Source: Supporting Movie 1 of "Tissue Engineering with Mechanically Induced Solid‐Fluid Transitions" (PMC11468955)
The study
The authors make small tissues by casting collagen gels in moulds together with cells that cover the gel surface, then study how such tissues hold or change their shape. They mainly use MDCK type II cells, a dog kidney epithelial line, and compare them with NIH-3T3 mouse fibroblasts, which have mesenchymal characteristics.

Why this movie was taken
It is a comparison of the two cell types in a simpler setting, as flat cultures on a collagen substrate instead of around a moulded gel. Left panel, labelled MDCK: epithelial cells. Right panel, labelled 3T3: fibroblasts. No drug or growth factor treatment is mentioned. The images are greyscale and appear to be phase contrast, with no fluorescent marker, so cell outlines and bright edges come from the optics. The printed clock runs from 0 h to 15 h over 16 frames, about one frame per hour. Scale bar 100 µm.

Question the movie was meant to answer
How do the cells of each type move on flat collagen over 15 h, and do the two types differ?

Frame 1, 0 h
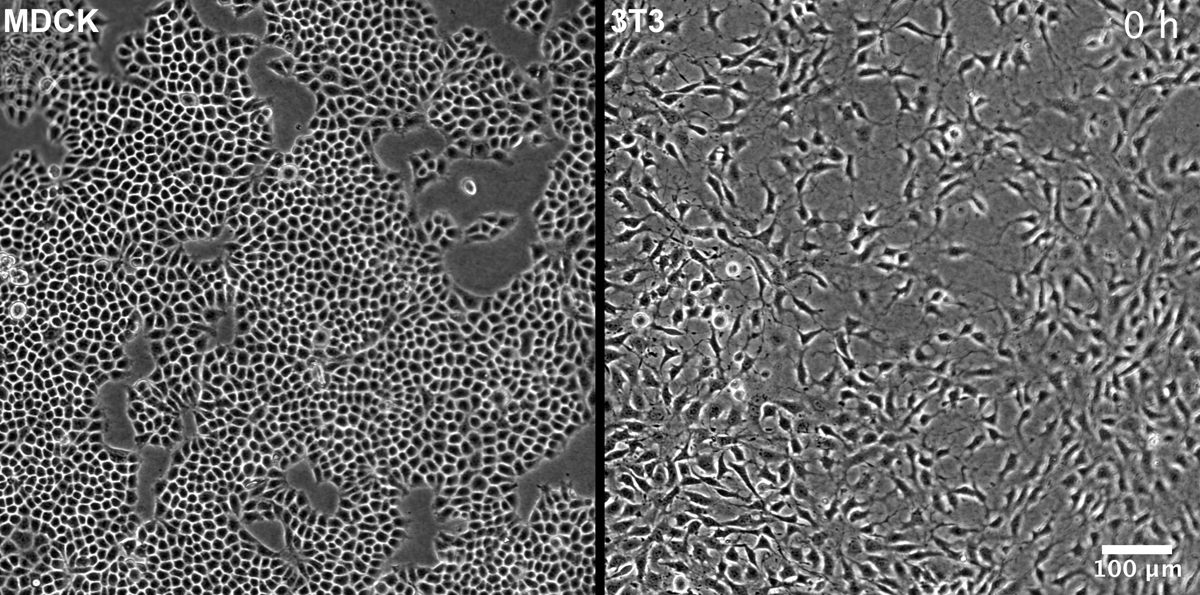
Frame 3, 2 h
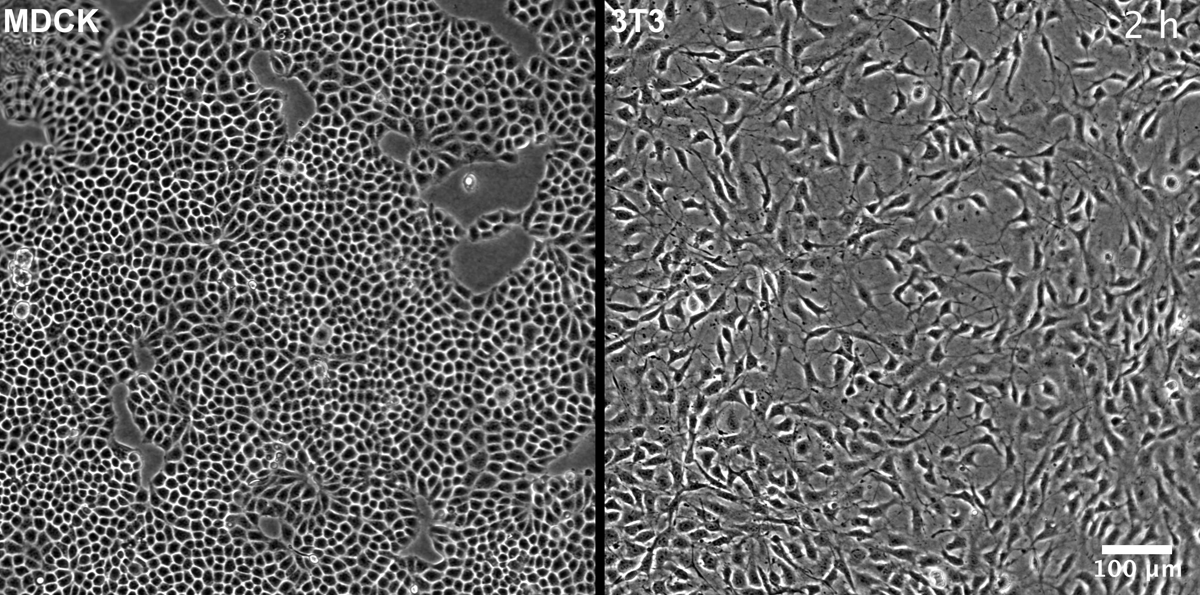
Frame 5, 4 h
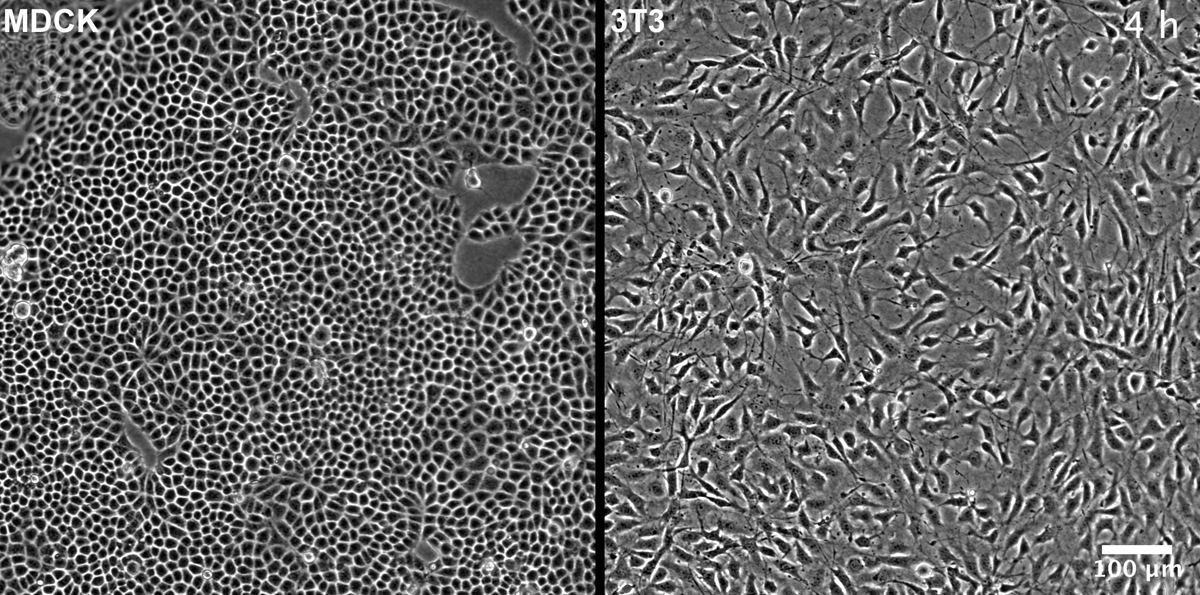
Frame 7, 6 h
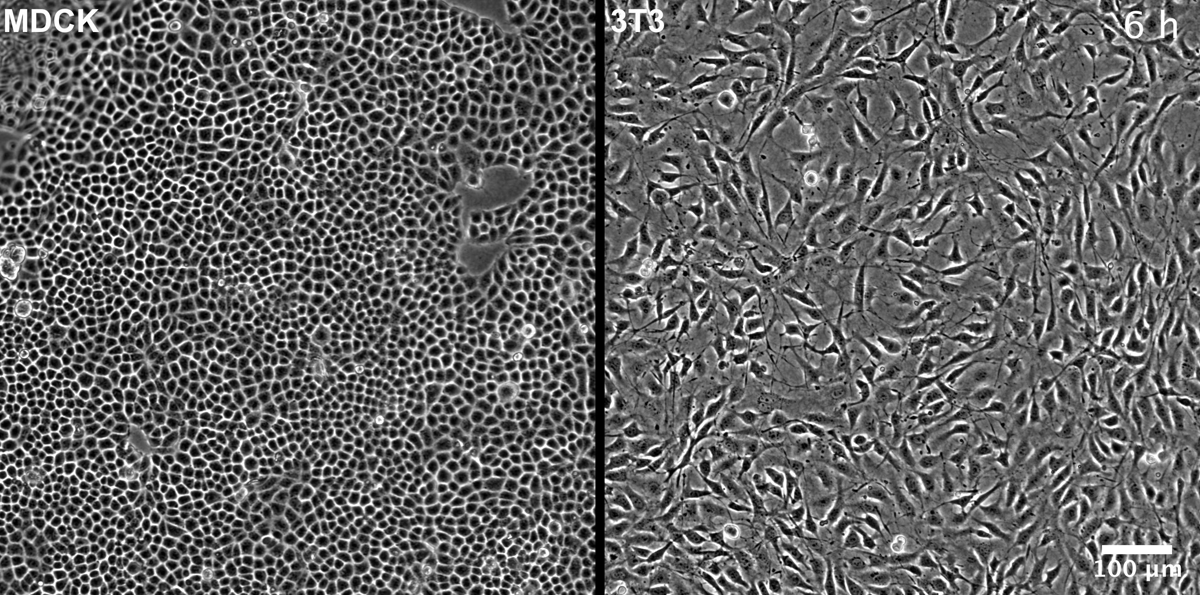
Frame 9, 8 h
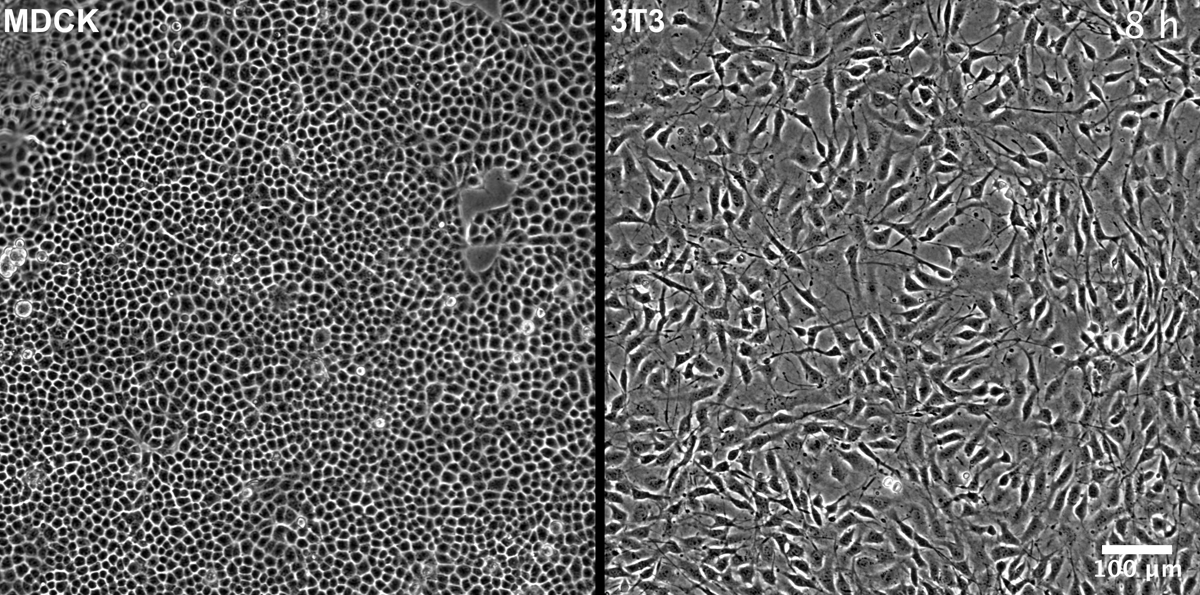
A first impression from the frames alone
The bright cell at the final closure may be the same rounded cell that lay alone in the gap at 0 h. Seen in frames: a rounded refractile cell sits on open collagen in the gap from 0 h and barely moves while the margin reaches it at about 3-4 h. It is still visible at the margin through about 7 h and hard to resolve at 8-11 h. A bright crescent then appears at almost the same field position at 12 h, is round at 13-14 h and irregular at 15 h. The notes treated the late cell as a new event, dividing or being extruded. Inference: the sheet may have closed over, under or around a stationary attached cell, partly covering it (the crescent) and then releasing it. The obstacle may also help set where the wound closes last, since the final rosette forms only a cell or two away. Continuity of identity is not proven.

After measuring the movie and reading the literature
Lone cell joins sheet; bright cell follows
In one movie, one round cell alone in a hole in a kidney-cell sheet appears to flatten into the sheet's edge, and hours later, as the hole closes, a cell at the same spot, possibly the same one, balls up bright.

The limits come first: this is one lone cell in one movie, with hourly frames and neither depth nor viability data. The decisive step, 11 to 12 h, could not be matched.

The observation holds. At 0-1 h a refractile cell lies on bare collagen. It moves up to about 11 um toward the upper margin, becomes a bright ball on a spread body, and bridges to the margin at 4 h. The hours the first reader found hard to resolve are readable. A phase-dark body sits within about 3 um of one spot in 8 of 8 frames from 4 to 11 h, darkening and enlarging while the bright rim disappears. A null shows that this is not automatic in a packed sheet: 0 of 100 nearby sheet cells, and 5.5% of 1,521 overall, stay so still under the same tracker. At 8-9 h it resembles its neighbours.

Seen: a fixed place, continuously occupied, changing from refractile to flat. Inferred, about 75%: a living cell attached and was taken into the margin. Its stillness also suits the reader's stationary attached cell, but its spreading and darkening do not suit an inert object that was merely covered.

At 12 h a bright crescent appears there, compact at 13-14 h and broken at 15 h. Position and surviving neighbours make the captured cell the likelier source, only about 55%. A grainy flat cell alongside is a real rival. The reader's condition for refutation, departure before 11 h, was not met.

The late event is of a common kind: 30 other bright tracks of at least three frames begin at 1-12 h, some of them debris. Two clear examples arise without a lone precursor, one beside a closing fan. Death or shedding against division stays open.

Several results went against wider claims. The gap with the cell closed at 4.61 um/h in equivalent radius, against 4.49 and 4.65 in two gaps without, so no delay is seen. Lines in the gel are not radially aligned to the cell above chance, so I dropped the idea that it pulls on the collagen. Bright detections follow closure at 6 of 15 sites against 12.4% at random, but fan edges contaminate that count, including the hit at this gap.

The paper reports slowing at confluency; Fig. S4a prints this field without comment on the cell, and Fig. S13 concerns light-killed cells. The nearest opened work is MDCK rounding and reintegration around mitosis. What remains new is one sequence, not a mechanism.

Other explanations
1) Attached, stationary obstacle overgrown, partly covered, then released (first reader): about 15%. For: it holds its place better than nearby sheet cells; no z data. Against: it loses all brightness, spreads and darkens like a sheet cell.
2) A different sheet cell, such as the grainy flat one, rounded up at the same place: about 35-40%. For: 30 other bright tracks; at (526,333) a flat pale cell becomes a bright ring within one hour, and at (313,558) one appears beside a closing fan, both without a lone precursor. Against: position and elimination of neighbours.
3) Mitosis: about 30%. For: round at 13-14 h, two bright spots about 12 px apart at 15 h. Against: bright in three to four hourly frames, long for mitosis (established knowledge).
4) Closure itself favours bright bodies: possible. New bright detections within 25 px in the 4 frames starting at closure occurred at 6 of 15 sites against a 12.4% random rate. The detector also catches bright fan edges: its hit for this very gap, (496,177), is the fan edge and not the late cell. So the excess is not established.
5) The lone cell sets where or how late the gap closes: under 10%. Equivalent radius fell 4.61 um/h with the cell and 4.49 and 4.65 um/h in 2 gaps without; these 3 of 3 closed in order of size. With 1 gap carrying a cell, a small effect cannot be excluded, and place of closure was not tested.
6) Drift or spliced frames: rejected.

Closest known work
Nearest opened: PMC4696517: MDCK cells round up, leave confinement to divide, and the daughters reintegrate. Same: rounding out and rejoining. Differs: micropillars and mitosis, not a gap. Left as new: one uninterrupted-looking sequence of a lone cell on collagen entering a closing margin, with a later bright cell at the same spot, n = 1.
PMC12527913 (opened): MDCK gap closure; mentions individual cells migrating into the gap in Rtn4a-overexpressing cells. Differs: no lone cell taken up and later rounded.
PMC4510701 (opened): MDCK gap area falls near-linearly by crawling and purse string. Differs: no cell in the gap.
PMC10112887 (opened for search terms): simulated extrusion linked to cell-arrangement defects. Differs: confluent model layer.
PMC12571905, PMC4337653 (abstracts only): crowded live cells are extruded. Same possible endpoint. Differs: no gap history.
PMC11468955 (source, opened): extrusion of light-killed cells.
Eight searches found no closer report; that is weak evidence of novelty.

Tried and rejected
Collagen lines read as pulling by the cell: rejected, radial alignment not above random centres. First dark-body tracks wandered onto other cells or bare gel and were discarded; the 8 px window version was kept and given a null. Block matching failed across 11-12 h. The bright-body detector picks up cell borders, fan edges and debris, so its counts are upper estimates. In a check 'no closure excess' could not be claimed: 6 of 15 sites against 12.4%, contaminated. The gap mask loses the last remnant at 11 h, visible by eye. Dark streak above the cell at 0-3 h: unquantified, not used. Movies S2 and S4 have no comparable case.

